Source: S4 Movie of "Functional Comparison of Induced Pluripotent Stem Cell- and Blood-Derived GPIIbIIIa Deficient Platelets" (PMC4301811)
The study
The authors made induced pluripotent stem cells from a patient with Glanzmann thrombasthenia, an inherited platelet disorder affecting the fibrinogen receptor GPIIbIIIa (integrin αIIbβ3), and from a healthy control. They compare platelets made from these stem cells with platelets taken directly from blood, looking at receptor expression, activation and behaviour on fibrinogen.

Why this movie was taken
It is the healthy-control, peripheral blood sample in a set of movies comparing control and patient platelets from both sources. Human platelets in Tyrode's buffer were put into fibrinogen-coated wells in the presence of the agonists ADP (5 µmol/l) and thromboxane A2 (2.4 µmol/l). Single panel, differential interference contrast microscopy, 20× objective; no fluorescent marker, so grey levels show optical relief only. The first image was taken after 1 min and later images every minute; the file has 5 frames, with no printed clock. Scale bar 10 µm.

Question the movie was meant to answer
How do the shape and surface contact of healthy blood platelets behave over time on fibrinogen in the presence of agonists?

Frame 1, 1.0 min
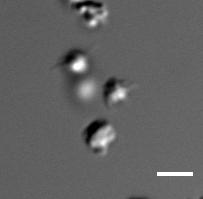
These are healthy human platelets, anucleate cell fragments meeting a fibrinogen-coated surface while ADP and thromboxane A2 push them toward activation. From other work, ADP acts through P2Y1 and P2Y12 and thromboxane through the TP receptor. Their calcium and G-protein signals reorganise actin and, through talin and kindlin, switch GPIIbIIIa to its high-affinity state. Filopodia can appear before a platelet is firmly attached [PMC7281675]; fibrinogen-bound GPIIbIIIa then signals back into the cell through Src-family kinases and Syk to drive stable adhesion and spreading [PMC6407232], so that a platelet can flatten and seal a wound. It is this spreading, more than the first filopodia, that should be impaired in Glanzmann platelets, and this sample sets the normal benchmark.

At 1 min the platelets are at mixed, early stages. Two compact cells, roughly 6–7 µm across, still stand tall, giving steep optical relief, yet each has a fine process reaching outward, probably a first filopodium probing the fibrinogen. Between them, a blurred platelet lies out of the focal plane, so it has probably not yet settled. The lowest platelet is broader, about 8–9 µm, with an uneven surface and a small protrusion, suggesting that it has begun to spread, although two touching platelets could look similar. The knobbly body at the field edge may be a small aggregate or an activated platelet. No cell yet shows a clear, thin lamella all round.

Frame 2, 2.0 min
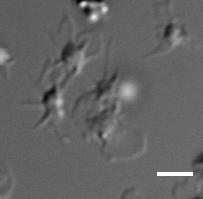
The platelets have gone from first contact to vigorous spreading within a minute, as expected if GPIIbIIIa is gripping fibrinogen and signalling to actin. The tall central bodies have lost about half of their optical relief, leaving lower, ridged cells with many filopodia, some 5–10 µm long. From the spot where the lowest platelet sat, a faint arched rim now bounds a thin sheet about 10 µm across, a convincing lamella. Filopodia and sheet coexist, so filopodial bundling and probably Arp2/3-driven branching run in parallel; on fibrinogen, other work also places lamellipodia about a minute after contact [PMC7281675]. The extra surface probably comes from the open canalicular system, the platelet's internal membrane reserve.

Spreading is not synchronous. More platelets have reached the surface, because cells now lie left of centre, at upper right and along several margins where the fibrinogen was bare at 1 min. Some keep thick bodies with a few long spikes, but one at the lower left already has a smooth, thin rim, so a platelet can go from landing to lamella within about a minute. The knobbly cluster at the field edge stays compact. A blurred platelet now beside the central group still seems unsettled; it may be the earlier one displaced or a new arrival. Overlapping processes and the one-minute gap make individual identities uncertain.

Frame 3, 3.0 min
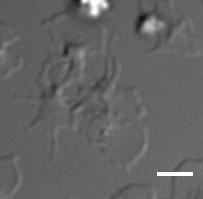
The platelets have shifted from mainly probing to sheet-spreading, and healthy cells now press much of their membrane onto fibrinogen. The central bodies have lost most of their height. Low, smooth arcs now edge broad lamellae there and in several cells at the field margins, while long filopodia persist, so lamellae probably fill in between anchored spikes. In platelets from other work, Rac1 and Arp2/3 are needed for such lamellae [PMC10886774]. Probing has not stopped: the platelet left of centre now has a straight lower spike about 9 µm long where only a faint edge lay before. The lower central sheet grows unevenly, holding its side rim nearly still while its lower edge advances about 2–4 µm, so protrusion is local rather than finished. A small grainy spot remains near its inner side, probably granules and organelles gathered centrally.

The late starters are catching up: the left-edge platelet is much lower, and the upper-right one has become an angular sheet with a corner at the tip of its former tail, as if the sheet grew along that anchored spike. A tall body beside the latter is probably a new arrival. The blurred platelet has gone, and a faint sheet occupies its place; it may have landed and spread, or drifted away. The knobbly cluster stays thick but now has a process about 7–8 µm long reaching away from it, so it may be activated without much flattening. Between it and the central group, two straight edges meeting at a corner mark a thin sheet, probably from the upper central platelet.

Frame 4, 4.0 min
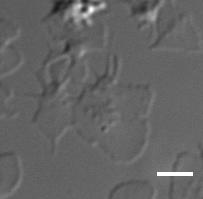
The platelets are consolidating: lamellae fill the gaps between spikes and early spreaders round off while late starters catch up. The platelet left of centre now has shallow, concave edges strung between its processes. Its lower spike has lost about half its free length, mostly because the sheet has advanced some 4 µm along it; the tip itself has moved back only about 1 µm. This supports the idea that lamellae fill in around anchored filopodia, with retraction a minor part. Above the lower central sheet, the neighbouring sheet pushes its rim outward by about 1 µm near the junction and nearly 4 µm at its far corner. The lower sheet's outer rim has essentially stopped, but its pointed lower corner has smoothed into a continuous arc, probably through membrane tension and cortical actin. A notch where the two rims meet suggests two abutting platelets, while grainy material stays gathered near their centres.

The tall body at upper right has collapsed into a lower, elongated shape with processes, repeating the earlier transition within a minute. The knobbly cluster is now ragged and broader, weakening my suggestion that it activates without flattening. The paired long filopodia persist, so not every spike has been absorbed. Faint edges below the left-edge platelet may mark another spreading cell.

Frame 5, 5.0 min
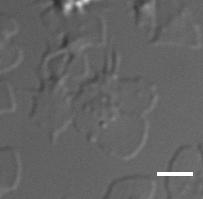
The platelets are nearing a spread plateau: mature lamellae largely hold their area, while cells that lagged are still flattening. The whole field drifts about 1.5 µm; allowing for that, the lower central sheet's rim stays within about half a micrometre, so protrusion there is probably balanced by membrane tension and cortical actin. Its upper neighbour still advances 1.5–2 µm along its free side while its far corner rounds off, leaving the notch between them distinct; the two abut without visibly merging. Grainy material stays central.

The platelet left of centre shortens its lower spike in a different way from before: the tip now withdraws about 1.5 µm while the sheet's edge beside it stays put, which looks like retraction rather than infilling. Its left spike holds, so filopodia are resolved individually. The faint cell at the left edge now has a continuous, angular margin, confirming that it is spreading. The upper-right late starter has lost more relief, although drift has carried part of it toward the field edge. The last thick spot of the upper central platelet has sunk, and the sheet between it and the knobbly cluster keeps its corner in place. The knobbly cluster is still tall where it remains in view. The paired filopodia persist, so even at 5 min healthy platelets have not all become smooth discs.

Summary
Healthy platelets turn fibrinogen contact into flat adhesion. From other work, ADP and thromboxane A2 raise calcium and activate GPIIbIIIa; the bound integrin then signals back to actin to drive spreading. The movie shows the shape changes, not these molecules.

At 1 min the central platelets were compact and tall, some with a fine process, and one was still out of focus. By 2 min more platelets had landed, the central bodies had lost about half their relief and put out filopodia 5–10 µm long, and thin sheets had appeared below the central group and in at least one newly landed cell. At 3 min lamellae dominated, though a new 9 µm spike also appeared, and a tall, probably newly arrived platelet lay at upper right. By 4 min sheets had advanced between spikes, one by about 4 µm along an almost stationary filopodium; neighbouring lamellae abutted, and the late platelet had begun flattening. At 5 min the lower central sheet held its rim, while its neighbour and late starters still changed and one spike withdrew. Some filopodia persisted, and the knobbly cluster retained high relief, though flatter margins had appeared around it.

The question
With agonists present, healthy blood platelets on fibrinogen go from compact bodies (1 min) through spiky, partly flattened forms with the first lamellae (2 min) to broad lamellae (3 min). The earliest spreaders then plateau: the lower central sheet's rim moves little from 3 to 5 min. They remain in place once spread, apart from a drift shared by the whole field, which suggests firm attachment. Final shapes vary: smooth arcs, angular sheets and cells with retained spikes.

The movie answers the shape question clearly for this small field. It answers surface contact only partly, because this contrast shows flattening rather than adhesion itself. Missing early seconds, overlapping cells and uncertain identities limit rates. It cannot by itself show dependence on GPIIbIIIa or agonists.

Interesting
First, two central lamellae meet at a notch that persists from 4 to 5 min while the upper one advances 1.5–2 µm on its free side. Contact may locally halt protrusion, or the sheets may overlap invisibly. Confidence in the notch is moderate; in inhibition, low. Two-colour membrane labelling with interference reflection imaging would distinguish these.

Second, the platelets at upper left seem to enclose a gap about 5–7 µm wide at 3–5 min; its relief is reversed relative to cell edges, suggesting bare surface. Tension along concave edges may keep it open, or spreading may be exhausted. Confidence is low to moderate. Membrane dye would confirm it, and blebbistatin, which inhibits myosin II, would test tension.

Third, the platelet seen tall at 3 min flattens substantially by 4–5 min, although drift takes part of it out of view. Late arrivals may be primed by agonist in suspension, or simply spread at the normal rate, since a cell that landed after 1 min already had a thin rim at 2 min. Confidence in priming is low. Adding platelets after timed agonist exposure, imaged every few seconds, would test it.

